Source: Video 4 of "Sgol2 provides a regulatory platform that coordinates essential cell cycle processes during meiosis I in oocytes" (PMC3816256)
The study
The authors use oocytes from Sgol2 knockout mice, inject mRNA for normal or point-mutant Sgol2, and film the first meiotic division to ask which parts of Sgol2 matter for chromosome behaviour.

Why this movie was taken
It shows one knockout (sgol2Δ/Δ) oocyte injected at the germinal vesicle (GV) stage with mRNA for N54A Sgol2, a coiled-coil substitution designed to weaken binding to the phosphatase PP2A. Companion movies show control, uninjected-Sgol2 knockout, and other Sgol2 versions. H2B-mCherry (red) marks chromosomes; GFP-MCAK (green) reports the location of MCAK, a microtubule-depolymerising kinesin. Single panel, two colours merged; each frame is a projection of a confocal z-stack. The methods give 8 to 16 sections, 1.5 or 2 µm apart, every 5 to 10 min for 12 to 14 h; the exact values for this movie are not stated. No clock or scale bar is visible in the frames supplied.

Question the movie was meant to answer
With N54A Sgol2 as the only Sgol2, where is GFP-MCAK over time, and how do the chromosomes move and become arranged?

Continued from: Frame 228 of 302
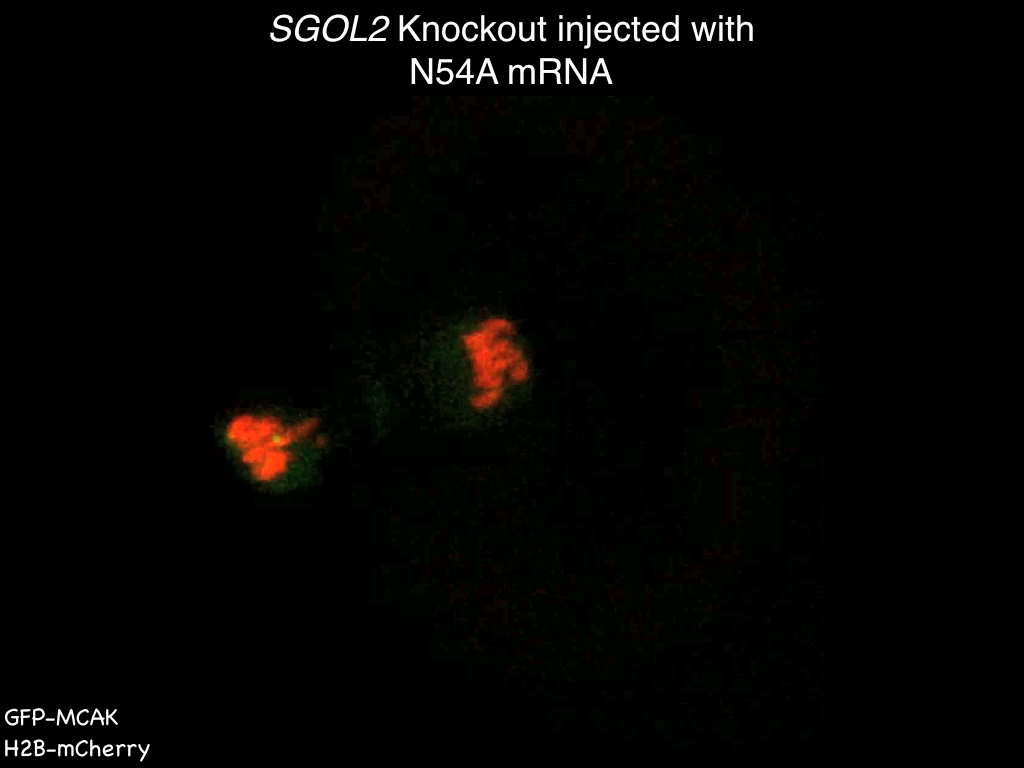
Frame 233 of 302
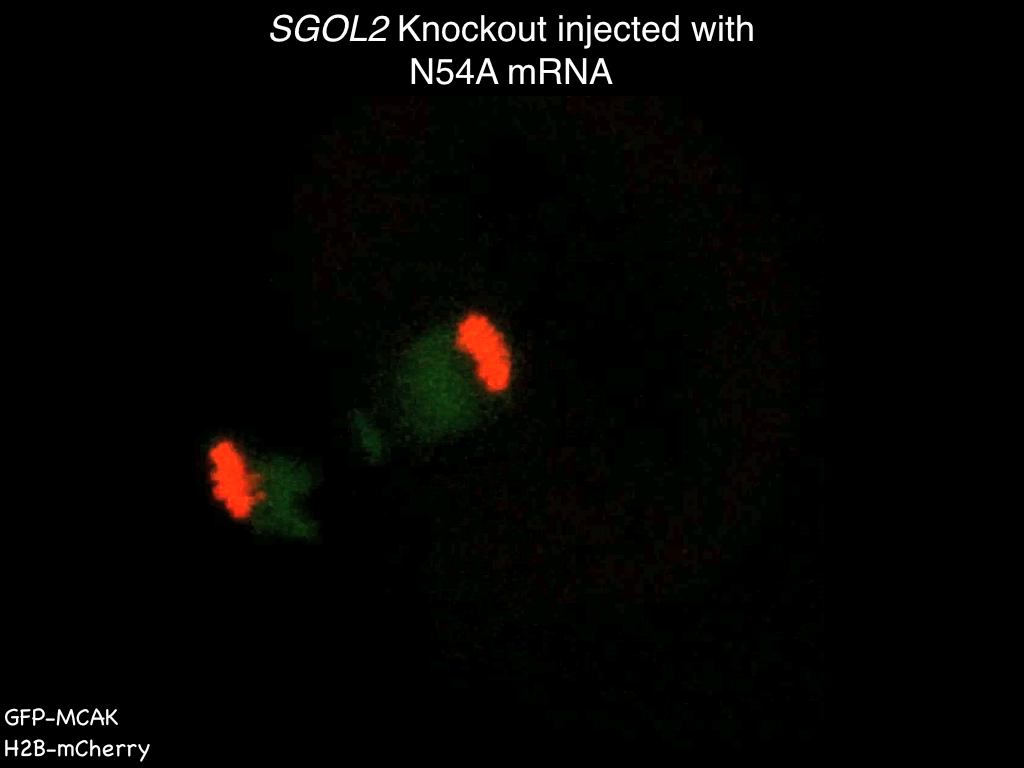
The oocyte is in late anaphase or early telophase I, tidying each homologue set as the two move slightly further apart. Each set has tightened into a dense bar across the spindle axis. The chromosomes trailing from the outer set have been drawn in, leaving only short protrusions on its inner face, so they were late rather than left behind. No H2B-mCherry bridge links the sets.

GFP-MCAK now fills the region inside each set, and a narrow band lies midway between them, across the axis. This probably marks remaining half-spindles and a midzone or forming midbody, where cytokinesis would pinch off the polar body, though neither microtubules nor membrane are marked. The last chromosomal spot has gone while GFP remains visible nearby, which supports release from centromeres over bleaching, although saturated H2B-mCherry could hide weak foci.

N54A Sgol2 thus permits clean-looking segregation. Compact sets do not show that sister centromeres remain joined.

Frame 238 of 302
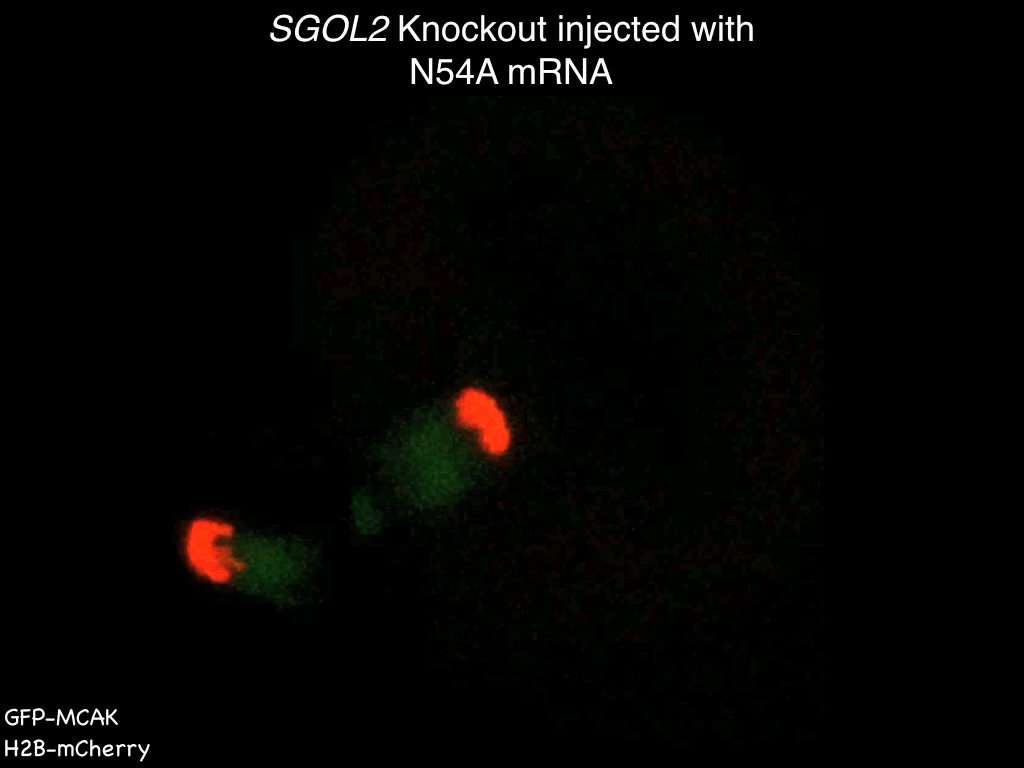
The oocyte is moving through telophase I, probably closing off the polar body. The GFP-MCAK band midway between the homologue sets has shortened across the spindle axis and become a more compact plug. That fits midzone microtubules being squeezed toward a midbody by a tightening furrow, although neither microtubules nor membrane are marked. The sets have separated only slightly further, so most anaphase movement is over. Their larger shared shift is probably oocyte or spindle rotation, with drift possible.

Each homologue set has also compacted and bent, its hollow facing the midzone. The outer set has curled most, its ends trailing inward. The remaining half-spindle may shape this curve, or chromosomes may be packing into a partial ring. The chromatin remains dense, with no bridge.

GFP-MCAK stays in the haze inside each set, with no visible return to centromeres. Nothing here shows whether N54A Sgol2 kept sister centromeres joined; that would need scattered single chromatids, or their absence, later.

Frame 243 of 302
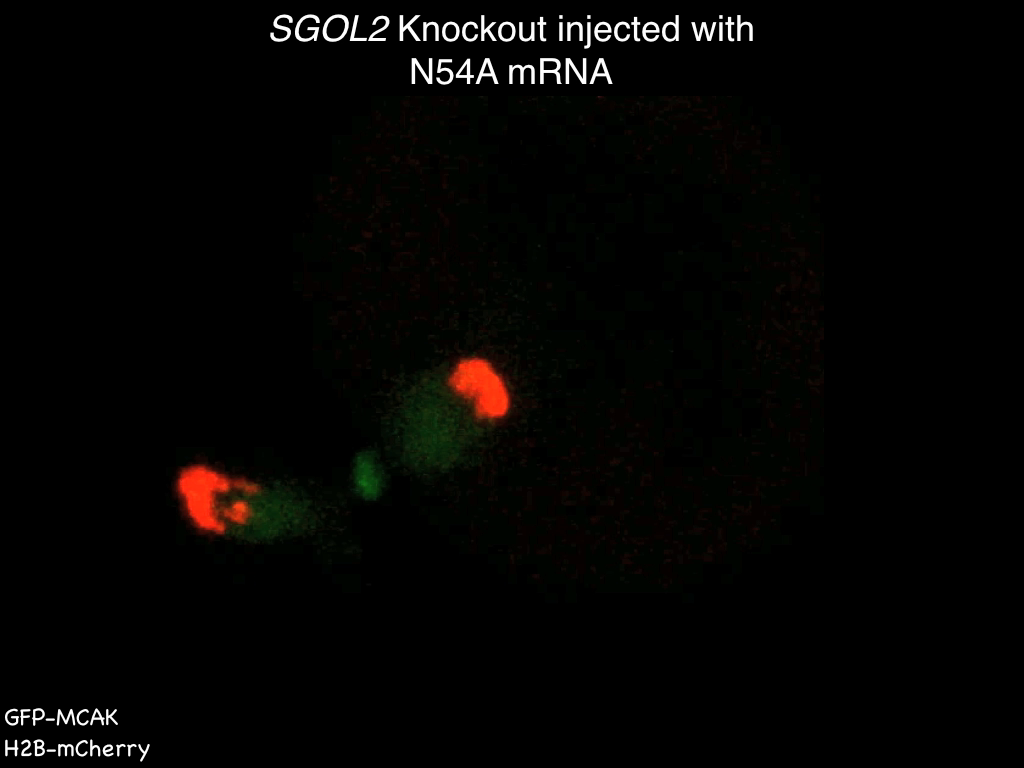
The oocyte is completing telophase I: the homologue sets have stopped separating while the structure between them condenses, probably into a midbody. GFP-MCAK in the midzone plug has become clearly brighter and more sharply bounded, while the haze beside each set has not brightened. Concentration on bundled microtubules as the furrow closes would explain this, though the plug may also have moved into better focus. The sets and plug moved together, so that shift is probably rotation or drift.

The two sets now behave differently. The inner set has packed into a thicker, bean-shaped mass, whereas the outer set, presumably in the polar body, has loosened on its inner face. There, one arm of H2B-mCherry chromatin reaches toward the midzone and a small, nearly detached clump lies beside it. These could be whole homologues, arms or single chromatids; the last would suggest that N54A Sgol2 failed to protect centromeric cohesin, but the projection cannot resolve this. GFP-MCAK has not visibly returned to centromeres.

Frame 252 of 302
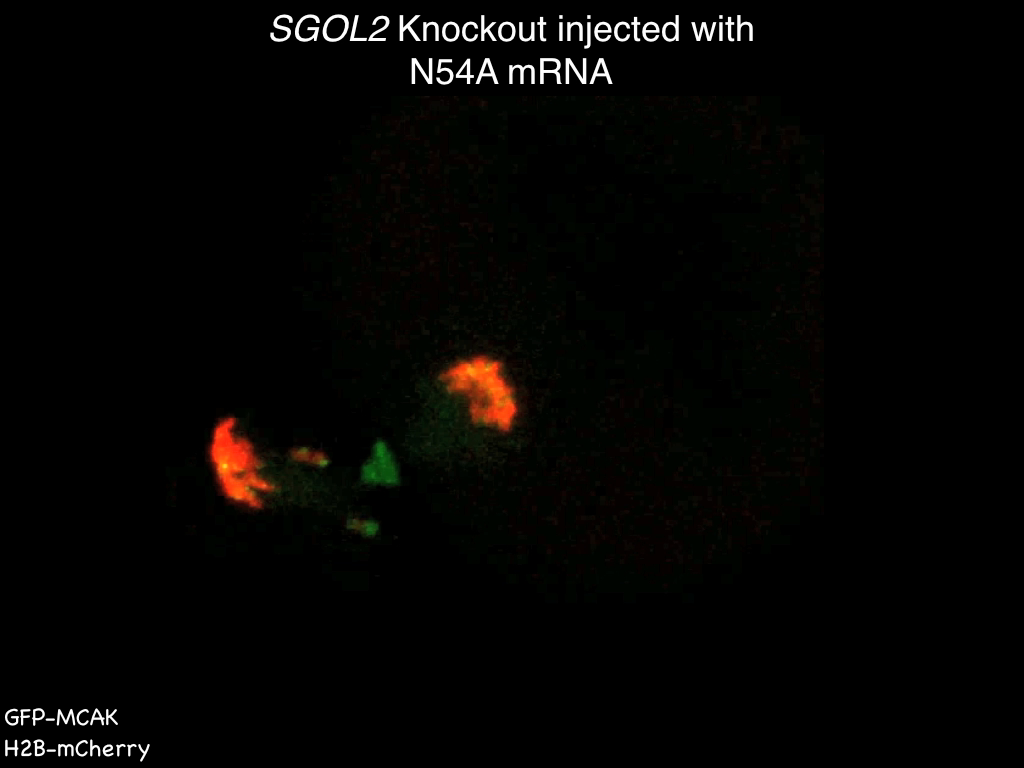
The oocyte is leaving meiosis I, and GFP-MCAK is returning to the chromosomes as the haze beside each set fades, probably because the old half-spindles are being dismantled. It showed first on the pieces coming off the outer set; now both sets have loosened into ragged crescents with GFP-MCAK patches too. Dimmer H2B-mCherry may help reveal them, but MCAK is also clear on isolated pieces. In mouse spermatocytes MCAK is similarly lost and then reloaded between the two divisions (PMC2652116). The midzone plug persists, brighter and triangular, as expected of a midbody.

The arm and clump in the last note were chromosomes coming away from the outer set. Two small pieces now lie well apart from it, the lower one having moved steadily until it is near the plug. That piece carried GFP-MCAK at its leading end, so its centromere probably led, pulled by microtubules. The upper piece is two-lobed with a GFP-MCAK patch on each lobe, so it could be two chromatids or a bent pair.

The lower piece's small size would suit a lone chromatid, as expected if N54A Sgol2 fails to protect centromeric cohesin. Intact sister pairs with unresolved centromeres remain possible, and polar-body chromosomes also scatter in an oocyte given normal Sgol2, so coming away from the set is weak evidence.

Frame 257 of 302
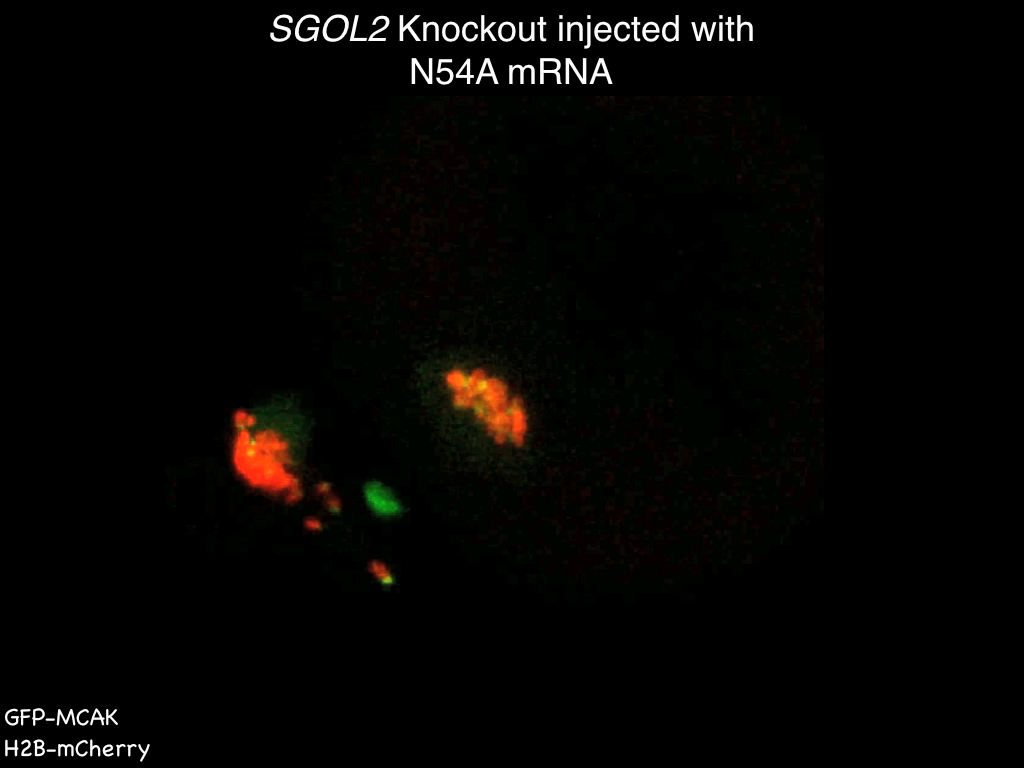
The oocyte is probably entering meiosis II, without an interphase nucleus forming. Its retained set has changed from a dense crescent into a band of rounded, separately visible chromosomes with GFP-MCAK among them. Faint GFP-MCAK haze now lies on both sides of this band, not just the midzone side, as expected if a second spindle is assembling around it, though microtubules are unmarked. The midzone plug has condensed into a smooth oval, consistent with a maturing midbody remnant.

In the presumed polar body, three small pieces now lie outside the main set; the third has either detached or come into view. The farthest moved roughly with the plug, so rotation may explain much of its shift. Its GFP-MCAK focus points away from the set and no longer at the plug, which weakens my idea of pulling toward the plug.

These pieces could be single chromatids or intact sister pairs. Their scattering does not decide it, because chromosomes spread through the polar body in an oocyte given normal Sgol2 as well. The retained set shows no scattering yet. Whether its units are paired sisters is unresolved, so the protection question stays open.

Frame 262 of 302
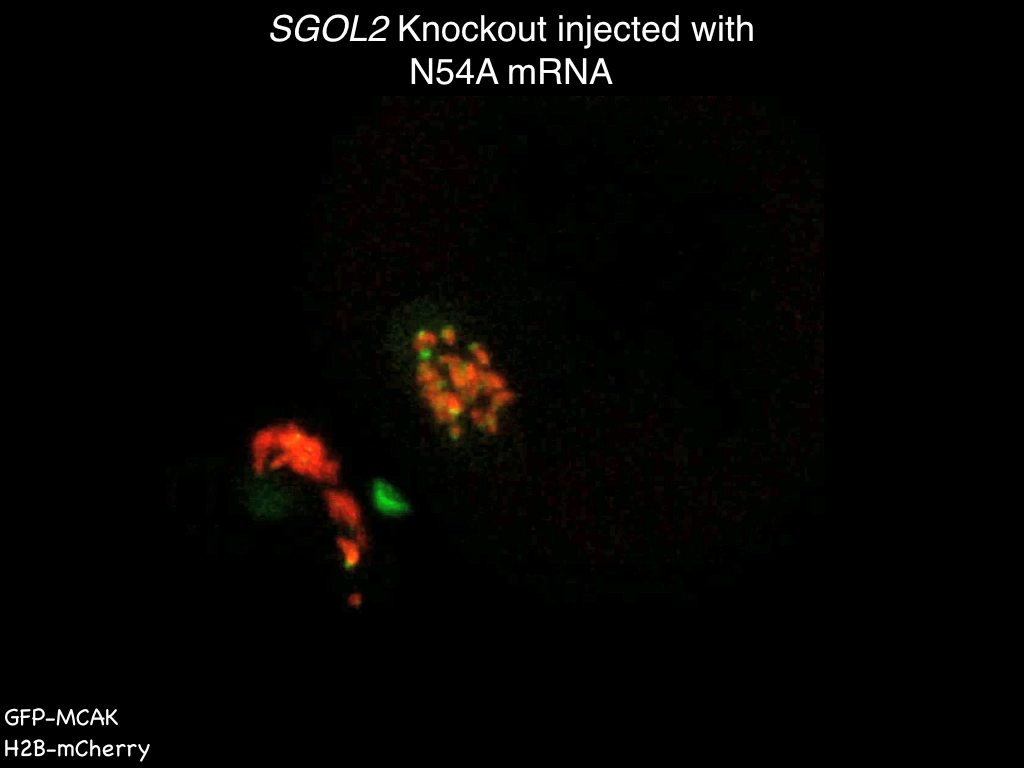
The retained chromosomes have lost their band-like order and spread into a loose group in the oocyte, the first scattering seen in this set. Many small H2B-mCherry units now lie apart with gaps between them, several with a single GFP-MCAK focus at one end. Single chromatids would do this if N54A Sgol2, binding PP2A poorly, had left centromeric Rec8 exposed to separase: without a joined sister to pull against, they cannot hold a metaphase II plate. However, an oocyte given normal Sgol2 passes through a similar loose stage soon after MCAK returns, so this much spreading also fits intact sister pairs in prometaphase II. Overlap prevents the count that would help. MCAK is therefore back near centromeres whether or not sister cohesion survived.

In the presumed polar body, more chromatin has left the main set, forming a broken chain past the midbody-like plug. The main set is again a crescent, with its GFP-MCAK haze now on the side away from the oocyte, so the contents have probably rotated. The plug persists.

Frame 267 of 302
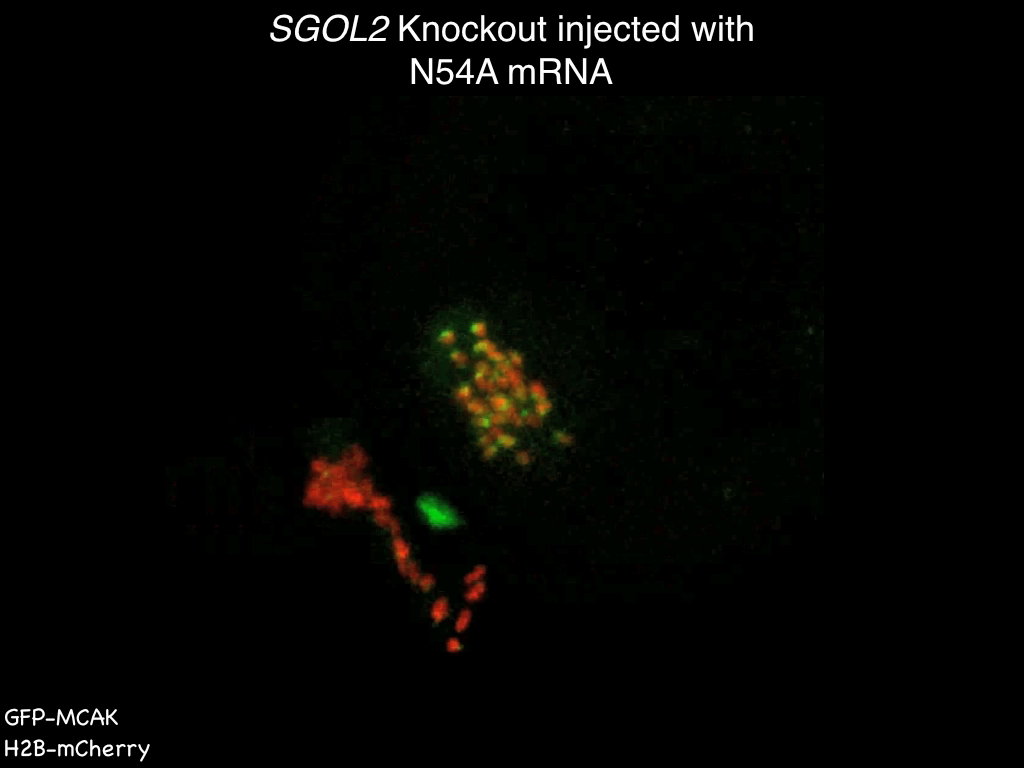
The retained chromosomes are dispersing further instead of gathering into a metaphase II plate. They now form a slightly longer, looser group of small, rounded H2B-mCherry units, many with one GFP-MCAK focus at one end, and a few lie alone at either extremity. This would suit single chromatids with no joined sister to provide opposing tension. I can make out roughly 20 to 25 units, but overlap hides others, so neither 20 intact sister pairs in prometaphase II nor a larger number of chromatids can be excluded. Only three acquisitions have passed since MCAK returned, which is too early to call the lack of a plate a failure. Centromere-near MCAK persists.

In the presumed polar body, chromatin has strung out into a longer chain of small rods that bends back toward the oocyte beyond the midbody-like plug. The chain lengthened more than the shared shift explains. GFP-MCAK foci are now hard to see on these pieces, and the haze is fainter and on another side of the main set, so any spindle there is probably unstable or turning.

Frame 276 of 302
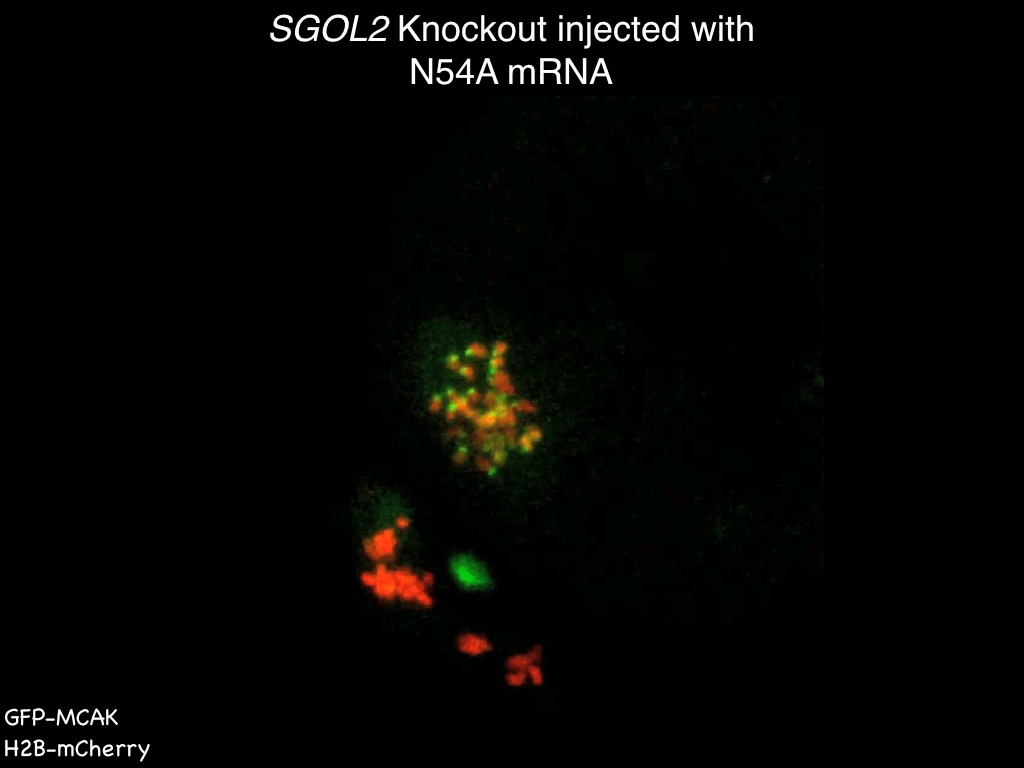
The retained chromosomes have not yet formed a metaphase II plate, but they have stopped spreading. Their elongated group shortened a little into a broader, uneven cluster with gaps, and the lone unit at one extremity no longer stands apart, so microtubules are probably still moving them. The continuing disorder suits single chromatids lacking a sister to pull against, as expected if N54A Sgol2 protects cohesin poorly. Prometaphase II remains equally possible, because only five acquisitions have passed since MCAK returned and an oocyte given normal Sgol2 was still disordered at that point. Many units carry a GFP-MCAK focus, often at one edge, but neighbouring foci cannot be assigned to paired sisters or separate chromatids.

In the presumed polar body, the chain first broke into two strings, which then shortened into clumps, while the main set split in two. GFP-MCAK foci remain inconspicuous there, although haze lies beside the main set. Unstable microtubule forces or early chromatin degeneration could drive this clumping. The midbody-like plug persists.

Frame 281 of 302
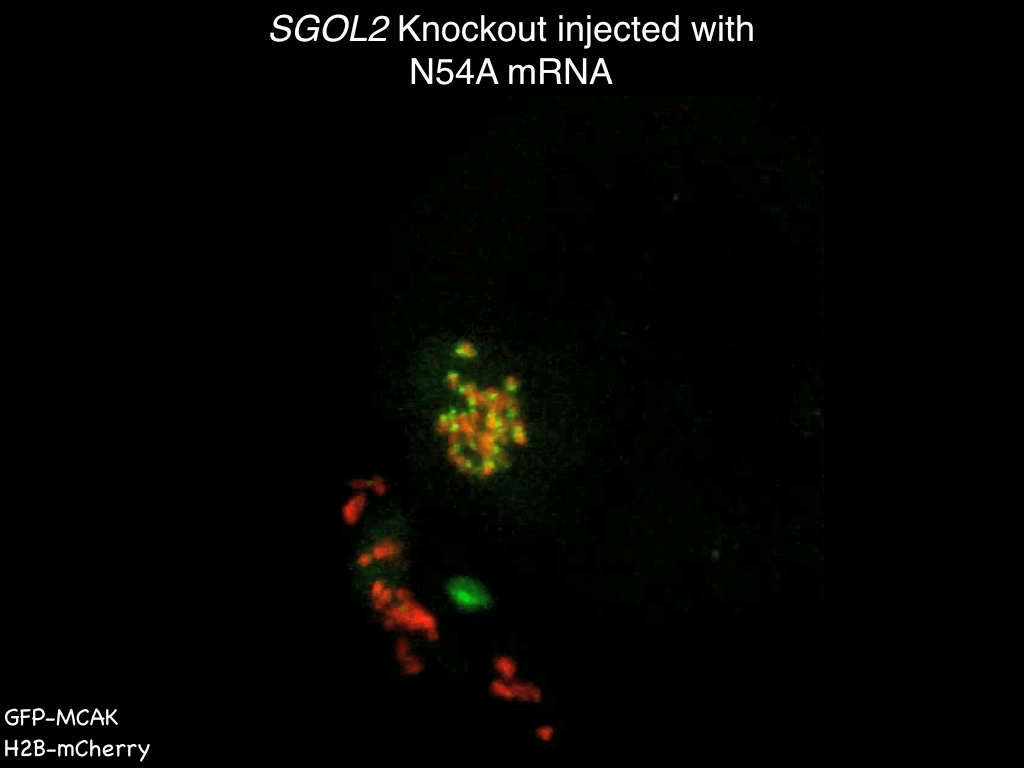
The retained chromosomes have still not formed a metaphase II plate, although most have drawn into a rounder, tighter cluster with small gaps. One unit with GFP-MCAK now lies clearly alone at one extremity, so microtubules probably gather most units without holding them all. Some 20 to 25 GFP-MCAK foci can be made out across the cluster, confirming persistent centromere-near loading with N54A Sgol2, but sisters still cannot be matched. Single chromatids that have lost centromeric cohesin would gather poorly like this, yet the tightening itself is also what sister pairs do on the way to a plate, so prometaphase II remains possible.

In the presumed polar body, the clumps have come apart again: the main set split into several rods and groups, some nearer the oocyte, and one small piece moved off beyond the opposite chain. This reversal weakens my suggestion of chromatin degeneration and better fits loose chatids or chromosomes pushed about by microtubules. They now span an arc about half the oocyte's width, so the polar body may be flattened or fragmented, though no membrane is marked. The midbody-like plug persists.

